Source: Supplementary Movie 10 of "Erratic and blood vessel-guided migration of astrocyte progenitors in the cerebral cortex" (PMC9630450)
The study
The authors label cells born in the ventricular zone of the developing mouse cerebral cortex and film them in brain slices and in living embryos, to learn how astrocyte progenitors move and reach their positions.

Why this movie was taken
Earlier films came from slice cultures, so the authors also imaged intact living embryos, still connected to the anaesthetised mother by the umbilical cord. Flt1-DsRed embryos were electroporated in utero at embryonic day 15 with a plasmid system that restricts GFP to astrocyte progenitors, and were filmed two days later by two-photon microscopy through a cranial window over the S1 region. Green is GFP (labelled astrocyte progenitors); magenta is DsRed (endothelial cells of blood vessels). The upper panel is the xy view and the lower panel the xz view of the same volume, reconstructed from optical sections 1 µm apart. Frames are 1 min apart; the printed clock is h:mm and runs from 00:00 to 01:14. No scale bar is visible in the supplied frames.

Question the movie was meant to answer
What do GFP-labelled cells do over time in the intact embryonic cortex, and how are they positioned relative to blood vessels?

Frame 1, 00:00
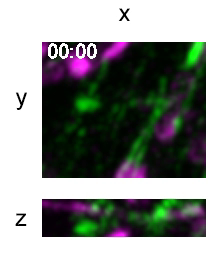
In the late embryonic mouse cortex, radial glia in the ventricular zone are shifting from making neurons to making glia, and the newborn astrocyte progenitors must spread through tissue that growing blood vessels are already invading. GFP marks progenitors electroporated two days earlier, and DsRed marks the endothelial cells of those vessels. Vessels could serve these cells as an adhesive track or a source of signals, or could simply be obstacles. With the embryo still on its placental circulation, the film tests how progenitors behave around perfused vessels, which slices lack.

At the start, the labelled cells hold different relations to the vasculature. One compact GFP soma lies in the parenchyma, clear of the nearest DsRed profiles in xy and at a different depth from the vessel strand in xz; a faint process above it points toward a vessel and may belong to it. Elsewhere, long GFP processes run obliquely down to a DsRed profile, and a small GFP body abuts another, close enough for contact, though two-photon resolution cannot prove it. A bright, elongated GFP profile at the edge of the field is probably a polarised cell or thick process. One frame cannot show who is moving; elongation only suggests an axis of travel.

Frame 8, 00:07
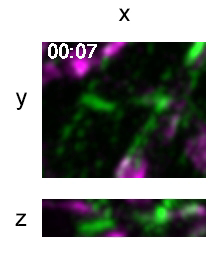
The compact progenitor in the parenchyma has begun to polarise and advance, mainly by pushing out its front. It changes little over the first two minutes, tapers on the side facing the oblique GFP processes by 00:04, and sends a faint tip ahead at 00:06. By 00:07 it is a slender rod about half as long again as at the start, and its rear has shifted forward far less than its front. The xz view shows the same lengthening, so the cell is not merely turning in the imaging plane, and its centre has begun to rise toward the depth of the processes ahead. The crossing of those processes holds its place, which argues against tissue drift. Probably actin-driven protrusion leads and actomyosin contraction will draw up the rear, but neither is labelled.

The new axis does not follow the faint process leading to the nearby DsRed vessel, and that process now looks separated from the soma. Either it is retracting or it belongs to another cell.

The cell points instead at a GFP arm that reaches back toward it from the crossing, clear from 00:01. The arm could be a neighbour's process or this cell's own leading process with a faint middle. Weak DsRed beside it, probably a thin vessel, lies at a shallower level. The soma touches neither yet, so it advances through parenchyma, but it may be heading for a vessel.

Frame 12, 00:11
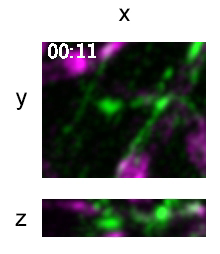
The progenitor has now drawn its rear up to its front, completing one cycle of extension and contraction that moves the soma forward. At 00:08 the back thins to a tail while the front swells. By 00:09 the tail is gone and the cell is compact, its centre having moved by nearly its own starting length. The front never stops: from 00:09 to 00:11 the whole compact cell keeps advancing at about half the pace of the contraction, and it has risen further toward the depth of the crossing. The shortening in both xy and xz, with brighter GFP, fits cytoplasm gathering into a smaller outline. Actomyosin contraction and rear detachment probably drive the fast phase, as in other migrating cells.

By 00:11 the soma is wedge-shaped, with a faint projection from one flank, perhaps a sideways probe. It nears the GFP arm ahead, though contact is unproven. It is not following a large vessel in xy; in xz it lies over a deeper DsRed profile, still separated from it. Those vessels do not travel with it, but they are not static: the round DsRed profile beside the crossing is fading while the one at the field edge grows, so vessels are shifting slowly through the imaged volume or remodelling.

The faint process near the upper vessel now appears as a long fibre left behind by the soma, so it probably belongs to another cell rather than being a retracting branch.

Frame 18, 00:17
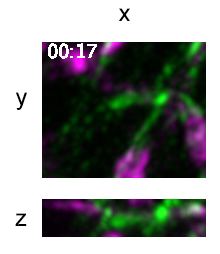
The progenitor has started a second, gentler step and now reaches the GFP arm ahead. After a short lull at about 00:12 to 00:14, when the soma barely moves, it lengthens forward again. At 00:14 it trails a thin process behind, and its front closes on the arm that was already in place. By 00:17 it is a tilted spindle whose rear has also come up a little, so the cell is displaced as well as stretched. In xz it has risen close to the arm's depth, while GFP in the soma dims, probably because cytoplasm spreads through a longer cell. The lull may be when adhesions reset before the next protrusion.

The weak DsRed signal now resolves as a thin strand, probably a capillary, running from the upper vessel past the progenitor's flank to the crossing, where other DsRed profiles meet. It is too strong to be GFP leaking between detectors. The progenitor started away from this vessel and has moved up beside it, so vessel attraction is a reasonable possibility, though contact is below the resolution. Oligodendrocyte precursors are known to use vessels as physical scaffolds [PMC11481185]; this movie cannot show that here.

Beyond the crossing, a curved GFP process has appeared since about 00:12, reaching the vessel at the field edge. The crossing keeps its place, so the advance is the cell's own. The elongated GFP profile at the field edge has lost about half its signal, so it is leaving the imaged volume.

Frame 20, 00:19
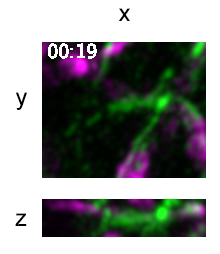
The progenitor is in the extension phase of its second step: its cytoplasm pushes into the GFP arm ahead while its rear stays put. Between 00:17 and 00:18 the arm, dim since the start, roughly doubles in GFP, and the spindle becomes a long rod that runs unbroken to the bright profile at the crossing. At 00:19 that rod persists while the rear has barely moved. In xz the GFP also spreads from the soma toward that profile and evens out. The cell may be flowing into its own leading process, or sliding along a neighbour's; shared GFP cannot separate these. Actin-driven protrusion with the rear still adherent is the likely cause, as in the first step.

At 00:19 the front seems to fork, one arm meeting the bright profile and the other joining an oblique GFP process. The cell may be branching to sample two routes, or simply overlapping a neighbour's fibre.

The thin DsRed vessel runs along the cell's flank to the crossing and now lies only slightly shallower than the cell, so close apposition is likely even though contact is unproven. The crossing shifts by far less than the cell stretches, so tissue drift does not explain the extension.

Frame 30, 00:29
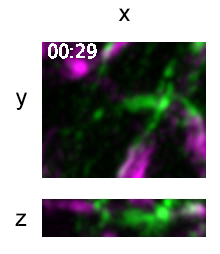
The progenitor is slowly completing its second step, bringing its rear forward while its front stays at the junction with the bright GFP profile. Its back tapers first, comes up fastest between 00:21 and 00:23, and loses its last thin tail by 00:27, leaving a shorter, thicker cell whose blunt rear barely moves by 00:29. The xz view shows the same shortening, and by about 00:25 the soma has finished rising and sits close to the depth of the crossing.

This retraction is slower than the first one, and the cell does not round up fully. Its front is probably held by adhesion or obstructed at the crossing, while actomyosin pulls the rear in.

Fine GFP arms persist beyond the junction, toward the small GFP body, and by 00:29 two are distinct. GFP along this side of the crossing is about a third stronger than at 00:19. The arms could be exploratory branches of the progenitor or neighbouring fibres. The bright profile hardly moves and was there before the cell arrived, so it is more likely a separate structure than this cell's advancing tip.

The cell now lies along the thin DsRed vessel, with its front where that vessel meets others. The large vessels still change outline around it, while the crossing keeps its position and depth.

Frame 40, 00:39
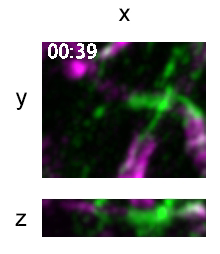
The progenitor has stalled at the junction and is only slowly gathering in its rear, in contrast to the minutes-long advance of its first step. Its front stays beside the bright GFP profile throughout. The back is still tapered at 00:34 and 00:36, and by 00:39 it is blunter and slightly farther forward, with matching shortening in xz. That shift is less than a fifth of the cell's starting length, so weak rear contraction against an anchored or blocked front is a guess. The cell may be pausing to form new adhesions or choose a direction.

The GFP arms beyond the junction keep strengthening and line up with the process below it. The alignment makes a crossing fibre from other labelled cells likely, but a slow forward extension by this progenitor is not excluded.

That lower process reaches a vessel whose DsRed walls now flank a darker centre, probably its lumen. The DsRed has come closer to the crossing along the process since the start of the film, either because the vessel is growing or because tissue is shifting through the volume. The progenitor's soma remains clear of this large vessel, but the thin DsRed vessel still passes its rear and flank to the crossing.

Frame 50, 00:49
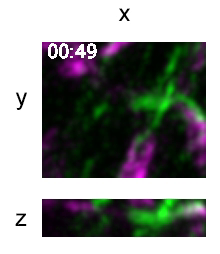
The progenitor has come to rest at the crossing. Its rear draws in a last small amount until about 00:43 and then only brightens, dims and changes outline from minute to minute. Its front stays at the crossing, and in xz it keeps its depth. A cell that earlier covered its own length in about ten minutes has therefore made no new step in about 20 minutes. Firm adhesion, a physical block or a lull in contractility could each explain this, and the film cannot choose between them.

The bright GFP profile at the junction now lines up as a straight streak with the oblique processes above and below. The process on the far side of the crossing has filled in from separate beads to a nearly continuous strand, with almost twice the GFP it had at 00:17. Its alignment favours a crossing fibre, probably from another labelled cell, but its strengthening after the progenitor arrived leaves a new process of this cell possible.

The fibre's lower end still meets a DsRed vessel, with GFP lying along or between its walls, so a perivascular contact is plausible. A curved GFP process also hugs the neighbouring vessel and often joins the crossing. The thin DsRed vessel reaches the same crossing, so the progenitor is resting at or very near a vessel branch point.

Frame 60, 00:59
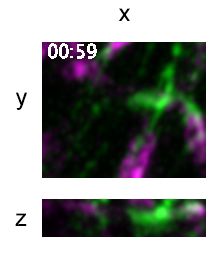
The progenitor remains at rest, with no new step for about half an hour. Its front stays at the crossing, and its rear, still since about 00:43, fades and sharpens without being drawn in. Small shifts of the rear in single frames are not sustained, and the cell keeps its length and depth in xz. A stable hold at the front with little rear contraction is the likeliest state. The cell's earlier steps suggest migration in bouts separated by long pauses, though it could also be settling here beside the vessels.

The bright profile rounds up around 00:56 and by 00:59 overlaps the progenitor's front, so it may be partly this cell's tip. The process beyond the crossing stays strong but no longer gains GFP, so its slow build-up has levelled off.

The curved GFP process stays against its vessel. Its bridge to the crossing dims at 00:57 and 00:58 but recovers partly by 00:59, so this looks like minute-to-minute fluctuation rather than a lost link. The oblique process still reaches the other large DsRed vessel. The soma remains clear of both, but the thin DsRed vessel still runs along its flank to the crossing.

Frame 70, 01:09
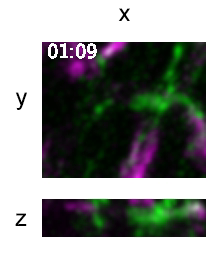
The progenitor still holds its position, with no new step for roughly 40 minutes. Its rear sharpens and blurs without net progress, its front stays at the crossing, and it keeps its depth in xz. The bright focus at the crossing dims at 01:09 without a matching gain in the body, so nothing yet shows cytoplasm moving through the cell. Part of that focus belongs to the crossing fibre, which reappears as a straight streak at 01:01 and 01:07. A cell this steady, after moving readily, is probably anchored or blocked rather than still stepping slowly.

The curved GFP process often joins the crossing as a nearly continuous arc to its DsRed vessel, also seen in xz. A vessel-directed arm of this progenitor remains plausible, though a neighbour's process is not excluded.

Behind the cell, a small GFP body intermittently shows a short arm, probably a separate process. GFP also still overlaps the upper vessel, as it has since early in the film, which suggests another perivascular contact of unknown parent cell. The thin DsRed vessel leads from near there along the progenitor's flank to the crossing.

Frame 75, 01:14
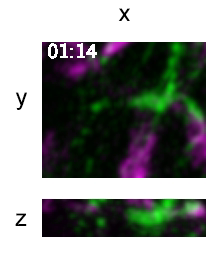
The progenitor ends the film at the crossing, about 45 minutes without a new step and about half an hour since its rear stopped drawing in. Its rear blurs, nearly fades at 01:12 and ends tapered at 01:14, while its front stays at the crossing and its depth in xz holds, so these are fluctuations around an anchored or blocked cell. The bright focus is back to its usual strength by 01:10, so its dimming at 01:09 was brief.

At 01:12 the oblique process runs almost unbroken through the crossing to the large DsRed vessel, which supports a separate fibre there. The process beyond the crossing remains about three times stronger than at the start of the film, so its growth or arrival has lasted. The arc on the neighbouring vessel keeps varying at its bridge, and its parent cell is uncertain.

DsRed overlaps the crossing again at 01:13 and lies beside it at 01:14. This belongs to the thin vessel that has run past the cell to the crossing for most of the film, so the cell ends close beside it, although contact remains below the resolution.

Overall, this cell made a fast step, then a slower one, rose toward the level of a thin vessel, and stopped at a vessel branch point, with its soma clear of the large vessels. Vessel guidance is plausible but unproven, and one cell cannot show whether this pattern is typical.

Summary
In the late embryonic cortex, astrocyte progenitors spread among growing blood vessels. Here one GFP-labelled progenitor moved through the tissue, pushing its front ahead and drawing its rear up in bouts. At 00:00 it was compact, clear of the large DsRed vessels and deeper than a thin one. By 00:07 it had stretched into a slender rod, front first, and by 00:09 its rear had caught up. It kept advancing to about 00:12, paused briefly, then lengthened again from about 00:14. A dim GFP arm already reached back toward it from a crossing of GFP processes; at 00:18 its cytoplasm filled that arm. Its rear followed more slowly, mostly by 00:27, with a last small advance to about 00:43. It then held its place to 01:14. In all, its rear moved about twice the cell's starting length. Actin protrusion and actomyosin contraction probably drove each bout, though neither was labelled.

The large vessels slowly changed outline, but the crossing kept its position and depth, so tissue drift does not explain the movement. A thin DsRed vessel runs from the upper vessel, along the cell's final position, to the crossing, where other vessels meet. Beyond the crossing, one GFP process strengthened about threefold over the film, mostly by 00:50. A curved GFP process and an oblique one reached two large vessels; their parent cells are uncertain.

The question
The movie answers this partly. It shows clearly that a labelled progenitor migrates in the intact embryo and can then hold its place: compare 00:00, 00:17 and 00:29 for displacement with 00:49, 00:59 and 01:14 for the hold. Its soma stayed clear of the large vessels. It started away from the thin vessel, rose toward its level and came to lie along it, ending at a vessel branch point (00:17, 00:29, 00:59). Close apposition is likely; contact is below the resolution. Oligodendrocyte precursors are known to use vessels as scaffolds [PMC11481185], but one cell cannot show whether this vessel attracted the progenitor, held it, or merely lay in its path, or whether the behaviour is typical.

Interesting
1. The progenitor slowed and stopped at a crossing where GFP processes and DsRed vessels meet. Either could anchor, block or signal to it, or the pause could be coincidental. The stop is clear; its cause is a guess. Tracking many cells relative to thin vessels, with laser cutting of the fibre or ablation of the vessel branch, would test this.

2. A GFP arm pointed back at the progenitor from 00:01, about a quarter of an hour before the soma reached it, and then filled with GFP within a minute. It could be this cell's own leading process, already on the thin vessel, with the soma following it, or a neighbour's process used as a track. I am sure the arm came first, not whose it is. A curved process from the same crossing, visible by about 00:12, lies on the edge vessel and has the same uncertainty. Multicolour sparse labelling or single-cell labelling with electron microscopy would help.

3. In xz, the soma rose steadily between 00:00 and about 00:25, toward the level of the thin vessel and the crossing, then held there. The crossing itself did not change depth, so I am fairly sure the cell rose. Movement towards a particular target is possible; tracking many cells in 3D relative to vessels would test it.

